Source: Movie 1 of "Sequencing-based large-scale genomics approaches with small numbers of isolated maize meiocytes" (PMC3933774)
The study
A methods paper. The authors isolate male meiotic cells (meiocytes) from maize anthers by hand and give protocols for using small numbers of them for RNA, small RNA, histone-mark and DNA methylation sequencing.

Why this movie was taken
It demonstrates the hand-collection step. Anthers from upper florets are squashed with a pestle in a drop of 1× PBS on a plastic coverslip, and more PBS is added to form a dome. Under an inverted microscope (40–100×), a heat-drawn glass microcapillary on a rubber tube is worked by gentle mouth-pipetting, with meiocyte clusters as the target. The protocol includes a second round: collected material is blown onto a fresh coverslip and collected again. No stain or fluorescent marker is mentioned; the view looks like plain transmitted light. The inbred line, meiotic stage, whether the material is fresh or fixed, timing and scale are not given for this movie. Magnification and focus may change between shots.

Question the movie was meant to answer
What is in the drop of squashed anthers, and how does the material behave as the capillary is used?

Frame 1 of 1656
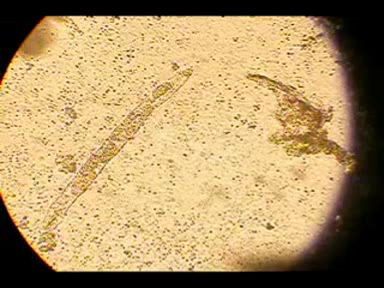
A maize anther has four lobes, each with a column of male meiocytes at its centre, enclosed by tapetum, middle layer, endothecium and epidermis. The tapetum nourishes the meiocytes as they divide to make haploid microspores. From other work, meiocytes of one lobe develop in near synchrony, joined by cytoplasmic channels and surrounded by callose, which helps explain why they can leave a squashed anther as a cohesive group. The collection exploits that cohesion: gentle suction should lift meiocyte clusters away from the somatic cells whose RNA and chromatin would contaminate the sequencing.

Here the squash has already broken the anthers open and mixed their contents in PBS. The long, tapered body is probably the contents of one lobe, because granular, cell-like masses lie in a row inside a thin, clear envelope, with gaps toward its ends. The envelope could be callose or a remnant of the lobe lining, and a strip of wall tissue is not excluded without a marker. The ragged, dense clump nearby looks like torn anther wall, and the many specks are probably organelles, starch and fragments from burst cells. No capillary is identifiable yet, and neither meiotic stage nor viability can be read at this resolution.

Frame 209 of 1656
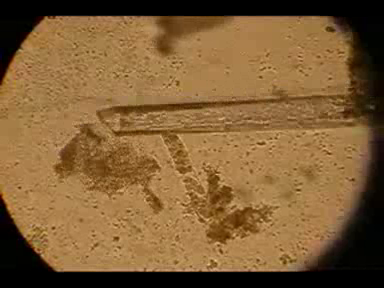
The first column of putative meiocytes is drawn into the capillary end-first as one flexible strand. Its upper end meets the mouth, the whole column bends toward the glass and shortens as it slides in, and only a few ragged scraps from its far end stay outside while the torn wall fragment remains nearby. Entry as one piece supports the cohesion proposed earlier, and its choice as the target strengthens the meiocyte reading. Callose, cytoplasmic channels or an enclosing lining could each hold the cells together.

In a new area of the squash, a second column is still lodged between two dense masses, probably somatic anther wall. As the capillary is brought in, the column's upper end separates from one mass, which shifts away, while the lower end stays caught in the other. The cells remain in file despite a narrow break partway along, so the attachment to wall debris seems weaker than cohesion within each segment. Whether suction, expelled PBS or direct pushing freed it is unclear. Isolation is incomplete here, and clinging somatic tissue could contaminate the sample.

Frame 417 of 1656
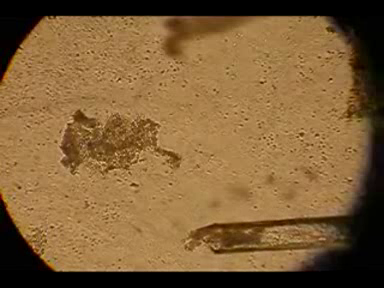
The second meiocyte column cannot be collected cleanly, because wall tissue stays fixed to its far end. Suction takes the column into the bore until the attached mass, probably anther wall, jams across the mouth. The column then comes back out, still in file and still joined to the mass. A second attempt goes the same way: column first, the mass caught at the lip, and then all of it disappearing into the glass. The cells therefore withstand repeated pulling and flow without scattering, and the lower end is anchored more firmly than the upper end was, perhaps by tapetal or wall remnants.

Now the catch is being expelled. The mouth was empty a moment ago. A dark plug then slid down the bore to the opening, and its ragged end now projects further out. It most likely holds the column together with its wall tissue, whose RNA and chromatin would dilute the meiocyte signal, so the operator may be rejecting a dirty catch, though that motive is a guess. The large wall fragment turned but was left behind, consistent with selective picking.

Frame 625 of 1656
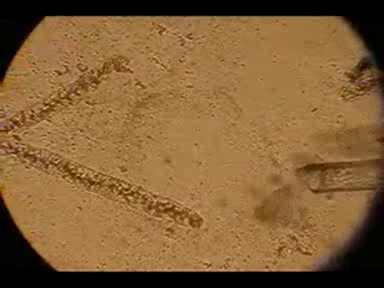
The capillary first blows out the previous catch, a ragged mass that probably includes the second column and its wall tissue, leaving the mouth empty. In a fresh part of the squash it takes up a short column piece, then grips one end of a long putative meiocyte column. The column bends sharply at the mouth without scattering and is drawn in as one flexible strand until a clump at its far end, probably anther wall, jams at the lip. A second column that touched it swings round but stays outside, so cells are held together more strongly within a column than between columns.

A column is then expelled, very probably the same one. A long body with a smooth, clear margin appears ahead of the mouth in fluid that was empty, its rounded tip nearest the glass, as expected if the end that entered first leaves last. The neighbouring column is pushed away and fine specks are swept into a curved band, which fits a jet of PBS. The two columns now converge only because the jet laid them that way. The expelled column is still whole, so its cover survived passage both ways, while the clump clings to the lip. If that cover includes tapetum, even a neatly captured column would carry somatic RNA and chromatin.

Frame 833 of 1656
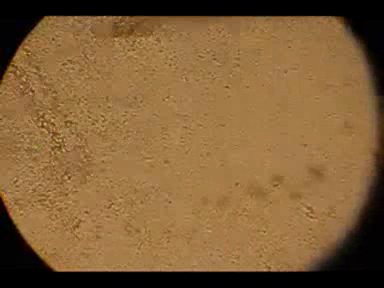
The two converging putative meiocyte columns are handled separately, so they are independent bodies and not one folded column. The capillary first catches the rounded tip of the lower one and swings it through the fluid, but it does not go in while the wall clump still hangs at the lip. The clump is shed, and the column comes to rest beside it, whole but out of focus.

The upper column goes next, end-first: it straightens toward the mouth, shortens as it slides in, and is gone. The capillary then returns to the lower column, which trails in line behind the mouth and is drawn in over its whole length, its far end free, while the dark clump stays outside. Such detachment would limit contamination by outer wall, but not by any tapetum inside the sheath. The retry after losing the clump suggests that attached wall, not the column itself, was the obstacle.

The view then slides to a neighbouring area of the same drop, as the dark clump moves off to one side. It holds no intact column, only loose granular material with a ragged strand, perhaps cell debris or dispersed cells.

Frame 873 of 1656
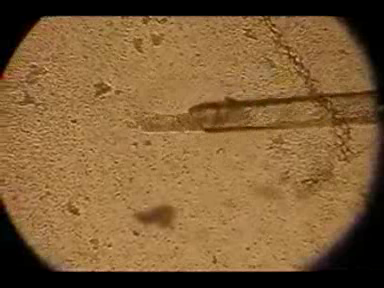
Another putative meiocyte column is being taken up end-first, with about half its length inside the glass and the rest still in file. The capillary meets its near end, and the column then swings into line with the bore as it slides in. The far end turns with the leading end, so the cells move as one body. Both ends look blunt, so this may be a segment broken from a longer lobe column during squashing. Its clear edge fits a sheath, and the ragged bits on its tail may be tapetal or wall remnants that would enter with it. Denser material now fills the bore just behind the mouth, which is probably the leading half of the column; the narrow band at the lip was there before uptake and belongs to the glass.

A nearby dark wall fragment and the small debris hold their relative positions, so the pull is local. The granular trail seen earlier also stays put beneath the capillary, so it is stuck to the coverslip or is a mark in the plastic. The intact column lay just outside the previous view of this drop.

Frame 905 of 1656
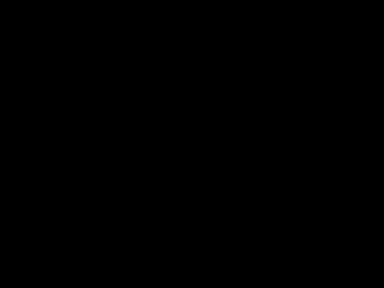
Nothing about the meiocytes can be read here, because the picture is completely black even when brightened, which points to an edit between shots or the lamp being off rather than to any change in the drop. The last putative meiocyte column was about half inside the glass when last seen, so its full uptake is likely but not shown. Whether its ragged tail, possibly carrying tapetal or wall remnants, went in with it also stays open.

The break could separate the first collection from the second, in which the captured material is blown onto a fresh coverslip and picked again, but that is a guess. If so, the next view should hold meiocyte columns in a field with much less wall tissue and fine debris. If dense wall fragments and crowded specks return, it is more likely another part of the original squash.

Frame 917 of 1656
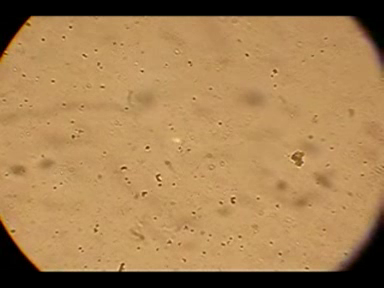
No meiocyte column or sizeable piece of anther wall is present in this new view, so it holds little of the tissue seen in the squash. What remains in focus is scattered specks and one small ragged clump. This fits a fresh coverslip before the collected meiocytes are blown out for the second round, but a sparse part of the original drop is still possible. My earlier test was too simple, because it did not allow for a view before the cells are released.

The specks and the clump keep their spacing throughout, so no flow is moving them and they are probably settled, stuck or marks in the plastic. Some could be starch or organelles from burst cells, but nothing identifies them as anther material. A faint wavy line and several blurred patches sit where similar ones sat throughout the squash, so they are most likely dirt in the optics and say nothing about the drop. No capillary can be made out with confidence. If columns next arrive from a capillary mouth, the second-round reading would gain support.

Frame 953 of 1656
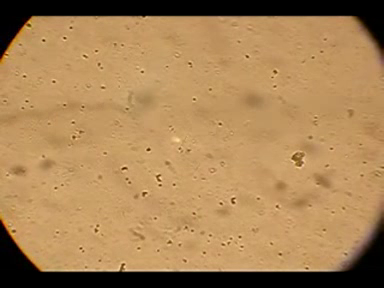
The drop still holds no meiocyte columns, and nothing has been released into it or taken from it. The specks and the small ragged clump keep their relative positions, so no detectable suction or expelled PBS is reaching this area. Earlier, free columns swung and slid as soon as the capillary drew on them, so stillness here suggests that the capillary is idle or outside the view, or that this material is stuck down.

The view therefore still fits a nearly empty coverslip awaiting the collected meiocytes, but it does not rule out a sparse part of the original squash.

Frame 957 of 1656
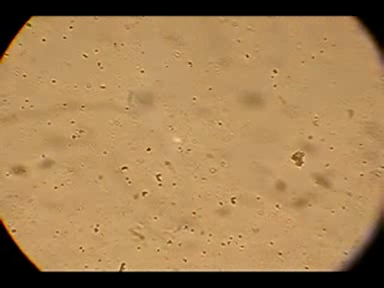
The drop has not visibly changed over these four frames: no meiocyte column has entered, and the specks and the ragged clump keep their places. So short an interval adds little to the earlier evidence that no suction or expelled PBS is reaching this area, and it cannot separate material stuck to the plastic from material resting in still fluid.

The whole field is slightly dimmer, but evenly so and without any structure moving, so this is more likely a change in lighting or exposure than anything happening in the drop. It could be the capillary or a hand beginning to cross the light path, but no glass can be seen. Whether this is a fresh coverslip awaiting the collected meiocytes or a sparse part of the squash remains open.

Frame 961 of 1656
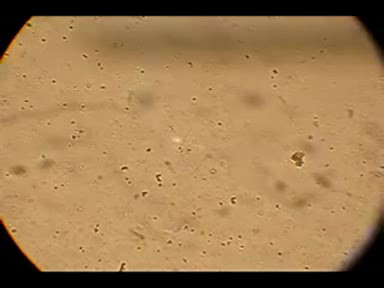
The drop's contents stay at rest while what is probably the capillary arrives above them. A broad, straight, blurred shadow now runs in from one side and fades out before reaching the other, as a glass shaft with its tip in view would. It is far out of focus while the specks stay sharp, so the glass is still well above the coverslip. This makes the slight dimming in the last note more likely to have been the capillary or hand starting to cross the light path.

The specks and the ragged clump keep their spacing, so neither the glass nor any expelled PBS is yet stirring the fluid around them. No putative meiocyte column can be made out inside or outside the glass. With no column here to collect, the approach fits a capillary coming to release its captured meiocytes for the second round, but it could equally be passing over a sparse part of the squash.

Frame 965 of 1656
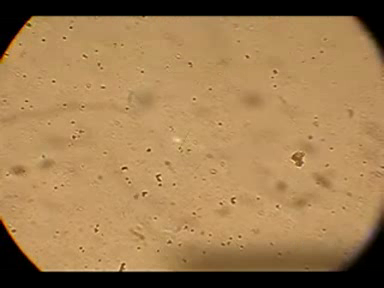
The drop's contents stay undisturbed while what is probably the capillary sweeps over them. The blurred shadow leaves one edge of the field within about two frames and lies along the opposite edge by the end, its blunt end still inside the view, so the operator is probably positioning the glass rather than expelling or drawing fluid.

The specks and the ragged clump keep their spacing through this fast crossing. The glass is therefore probably still in the air or high in the PBS dome, where its motion would barely stir fluid near the plastic, though stuck material would not respond anyway.

No meiocyte column is visible, and the blur hides whether the glass carries any. Release for a second collection remains plausible but unseen.

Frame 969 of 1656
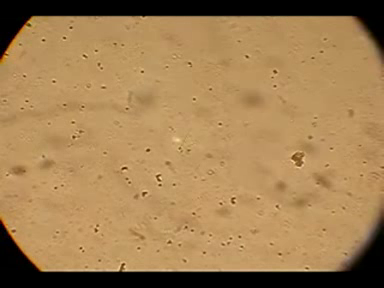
The drop has received no meiocytes from this pass. The probable capillary's shadow is gone by the next frames, and no putative column or new fragment lies where it was. Its sweep therefore looks like the operator searching for the right position above the drop, and the glass may still be just outside the view. This slightly weakens my suggestion that the approach would lead directly to release, although the second collection could still follow.

The specks and the ragged clump keep their spacing after the glass has gone, with no drift or rebound. Fluid dragged by glass moving close to the plastic would probably have shifted loose material, so either the capillary stayed well above it or this debris is stuck down. Whether this is a fresh coverslip or a sparse part of the squash remains open.

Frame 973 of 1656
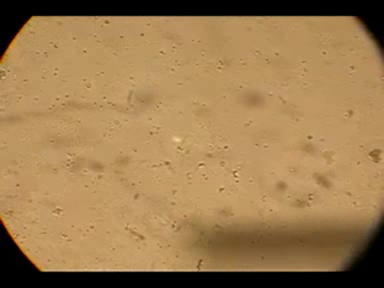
The coverslip has been slid under the objective while the capillary returns, still with no meiocytes to collect. The sharp specks and the ragged clump all shift in the same direction, the clump by about a fifth of the image width, and keep their spacing. That is how material carried on moving plastic behaves, whereas a jet or suction from the glass would move nearby debris most, and none is seen streaming toward it or away from it.

The blurred patches, the faint wavy line and a small bright spot do not shift with the specks, which confirms that they are dirt in the microscope or camera optics.

The probable capillary again lies well out of focus, its end inside the field, so it is still above the plane of the specks. The operator is probably bringing a new part of the preparation into view, but no putative meiocyte column is visible yet and release for a second collection remains unseen.

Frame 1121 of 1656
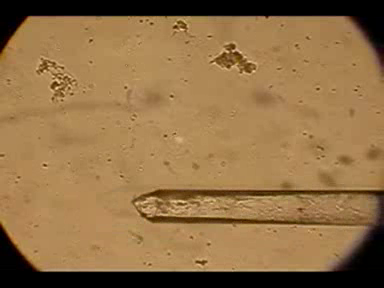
Every putative meiocyte column in this view has now been collected, one at a time, from a field with little wall tissue. The columns were already lying in the drop: they came into view with the specks as the coverslip slid, next to the area that had looked empty. Their release was therefore not seen, and the second-round reading rests only on how clean the field is.

The column nearest the glass goes first. Next, a neighbour swings its near end to the mouth and disappears. The largest then swings into line with the bore, its far end sweeping against a separate small, pinched body, and both are gone in turn. Finally the glass moves to the column farthest away, which lies at its mouth and then vanishes while the clumps and specks nearby stay in place.

Before capture, the first column showed separate rounded cells spaced out at one end within a clear outline, which strengthens the idea of cells in file inside a shared cover. Its composition, and any tapetum, remain unresolved.

Two irregular clumps, perhaps somatic debris or damaged cells, stay put, so local suction enriches the columns. The streaky bore looked similar before uptake, so that texture does not show captured cells.

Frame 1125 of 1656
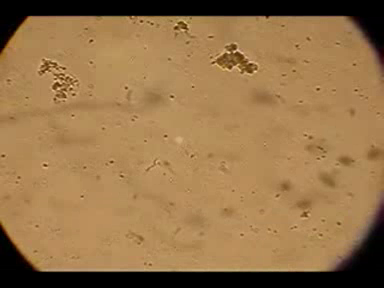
The capillary is withdrawn past the edge of the field, probably carrying the collected meiocytes, and leaves no putative column behind. The glass slides away within a few frames, its outline still fairly sharp, so it is drawn aside through the drop more than lifted. The fluid it had covered holds only specks and small fragments, so no column was hidden beneath it. This strengthens the earlier inference that the last column was taken up, although the blurred bore cannot confirm its contents.

The withdrawal stirs the PBS. A small dark fragment near the glass disappears from its place, several specks rearrange, and a fine branched shred comes into focus where none was clear before. The two larger clumps barely move, so they are probably stuck to the plastic or too heavy for this weak flow. If they are somatic debris or damaged cells, leaving them behind is the enrichment the collection seeks, though finer debris or attached tapetum could still be in the glass.

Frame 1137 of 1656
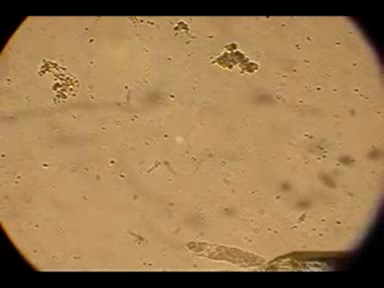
Another putative meiocyte column is at the capillary mouth, and it has probably just been caught, not released. The glass re-enters at the edge of the field with nothing ahead of it, and within about two frames a column extends from its mouth over fluid that was empty before. Blowing it out of the bore could do this. However, earlier columns swung just as fast as suction gripped one end, and this one could have been lying beyond the edge of the view. No specks stream away from the mouth as the earlier jet made them do.

The cells lie in file inside a continuous clear margin. A narrowing sets off a rounded knob at the free end, perhaps a few cells in a pinched part of the sheath.

Several small shreds and fragments turn or change outline without travelling far, which fits a brief, weak flow over loosely anchored debris, while the two large clumps stay put. Release onto a fresh coverslip is therefore still not shown in this field.

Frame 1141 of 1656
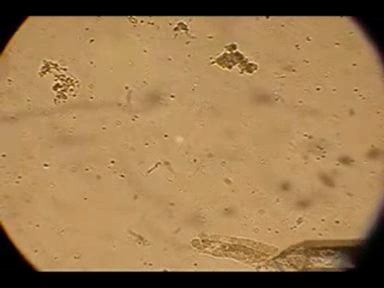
The putative meiocyte column at the capillary mouth holds its place, still attached by one end and still in file. The body outside the glass looks wider, with a pale strip along one side and a denser strip running back to the mouth. The rounded end is doubled in the same way, so this is most likely one moving column recorded in two positions at once, as moving glass has been elsewhere, and not two columns side by side.

The glass has moved a little further into view, exposing more of its mouth, yet the rounded free end has not advanced and has kept its narrowing. Cells being expelled should have moved away from the lip, so this fits a column gripped at one end better than one being released. No cells are seen scattering, consistent with a shared sheath, or callose and cytoplasmic channels, holding them.

A few nearby shreds change shape slightly while most specks and both large clumps stay put, so any flow is weak and local.

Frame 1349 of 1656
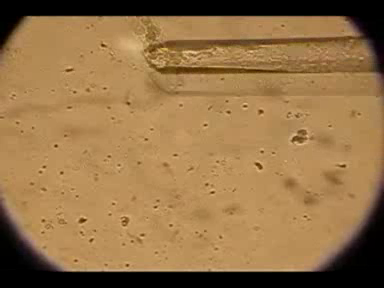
The capillary has begun to take up another sheathed putative meiocyte column. The column lay free in the fluid before the glass came down, with several dense, rounded cell masses in file inside a clear outline and a pale near end. The lowered mouth met that end, and rounded, granular material now lies at the opening while the rest continues outside at an angle. The strand bends at the lip without visibly scattering, which adds to the evidence for a flexible shared cover or strong links between cells.

The column last seen at the mouth was taken first: once the glass had moved inward it was gone, while the two large clumps and the specks around them kept their places. That settles the earlier doubt in favour of uptake over release.

In between, the capillary was raised out of focus while different parts of the preparation passed beneath it. These held several ragged clumps and a dense, elongated body, perhaps wall tissue or another column, and none was picked. A curved boundary, probably the drop's edge, entered the view and left again on the same side, so the search turned back into the same drop. The dense specks around the glass show that fine debris remains available to contaminate a collection.

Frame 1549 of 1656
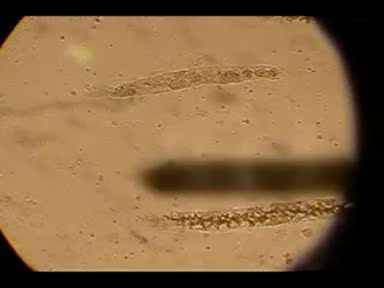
The capillary takes up one putative meiocyte column after another, raised out of focus between picks while new areas pass beneath it. The column at the mouth goes first: its cells show as separate beads in the strand outside, and then nothing is left while the specks around it hold still. Next, of two columns lying close together, the smaller goes in first and the larger swings across the mouth and follows, leaving a dark ragged clump in place. A longer column is then gripped by one end, swung through the fluid, stretched into a narrow strand at the lip, and drawn in, again with nearby clumps unmoved. These losses occur within unchanged views, so uptake is well supported.

One newly exposed column holds dense cell masses in file, with clear gaps, inside a smooth continuous margin, among the best views yet of a probable shared cover. The darker, jagged strip lying roughly parallel lacks that margin and is probably torn anther wall, or a collapsed column. Elsewhere, separate clumps in a loose row could be a column whose cover failed, so cohesion may not survive every squash.

These dense, wall-like pieces weaken my second-round reading: this may be the original squash, or a second drop with considerable somatic carryover.

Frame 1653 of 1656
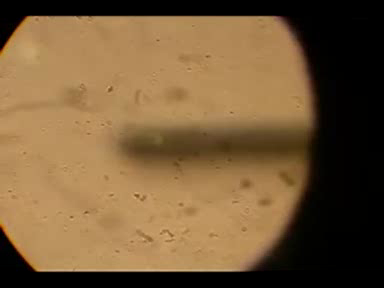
The capillary takes the sheathed putative meiocyte column and leaves the jagged strip beside it, the best-controlled example of selective uptake so far. The coverslip first shifts both bodies equally, bringing the column's end to the mouth. The column then slides in end-first: its cell masses pass the lip in turn, the part outside shortens, and it is gone while the strip and nearby clumps hold their places. The strip is still either wall or a collapsed column; being passed over does not identify it.

A second column, its tip pale as though emptied of cells, is then met by the mouth. It swings into line, a dense cell mass still in its trailing part and an almost clear sheath at the lip, then shortens and disappears into the glass. A small dark grain that lay at its tip stays outside. The sheath therefore goes in with the cells and transmits the pull even where it looks empty, which fits a continuous tube better than cells merely stuck together.

The movie thus nears its end with only shreds and specks in view. Cohesion within columns makes this picking possible, but tapetal carryover and the second round remain unresolved.

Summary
Maize male meiocytes develop in a column within each anther lobe, from progenitors that form a column at the lobe's centre (PMC4065268). From other work, synchrony, cytoplasmic channels and callose link them. Squashing frees putative columns, wall fragments and fine debris into PBS (frame 1), and the capillary exploits the columns' cohesion.

Between frames 1 and 873, columns align with the mouth, bend and slide in as units, the first by about frame 49. Attached wall tissue repeatedly jams at the lip, and two catches are blown out again: a plug probably holding a column and wall tissue (about 400–433), and a whole column near 601. After its wall clump is shed, that column is taken up again (about 775–820), following its neighbour (727–754). After a black break (877–904), a sparse view holds no columns until the coverslip slides and brings several into view; all are collected by frame 1121, leaving two clumps. Further columns are then taken near 1147, 1360, 1423 and 1492. Near the end a sheathed column enters while a jagged strip beside it stays (about 1567–1579), and one more follows (1636–1648). No stage, viability or meiotic progress could be read.

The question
The movie answers most of it. The drop holds elongated, cell-filled columns that are probably meiocytes, dense fragments that are probably anther wall, and abundant specks and shreds (frame 1). Columns behave as flexible, cohesive bodies: they swing toward the mouth, bend and enter end-first, with one caught half inside at 873, and they can be expelled and collected again whole (601, 820). Nearby wall fragments and clumps often stay put (873, 1125, 1582), so suction is local and picking selective, although attached wall can follow (417). Cell identity lacks a marker and purity is unmeasured. The second collection is suggested by the cleaner field after the break but not established: the columns there were already in the drop when it came into view, and the expulsions seen were both within the first squash.

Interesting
First, the columns have a smooth, continuous margin, with gaps between cell masses inside it (frames 1, 1345, 1549), and an almost empty stretch still carries the pull (1642). It could be lobe lining, possibly including tapetum, or callose. In wheat, intact columns from squashed anthers can be largely free of somatic cells, although a single tapetal layer surrounds them in the anther (PMC6249822), so either is plausible here. I am fairly sure a shared cover exists, but unsure of its nature. Aniline blue for callose, a nuclear stain and tapetal transcript markers on collected columns would test this.

Second, columns stay whole under suction, and even through uptake and expulsion, while separating from neighbours, so cohesion within a column exceeds attachment between columns. Attachment to wall is variable: some columns leave it behind, and others bring it to the lip (229–259, 417, 574–598). I am moderately sure, since squashing may have loosened outer joins first. Measuring the suction needed to part each junction, with and without callose digestion, across meiotic stages, would show what holds them.

Third, some columns look gapped, pale-tipped or broken into loose clumps (1030, 1516, 1549, 1630). This could reflect stage-dependent rounding and callose loss, or squash damage. I have low confidence in either. Staging by chromosome staining, viability dyes and comparison with gently dissected anthers would distinguish them.

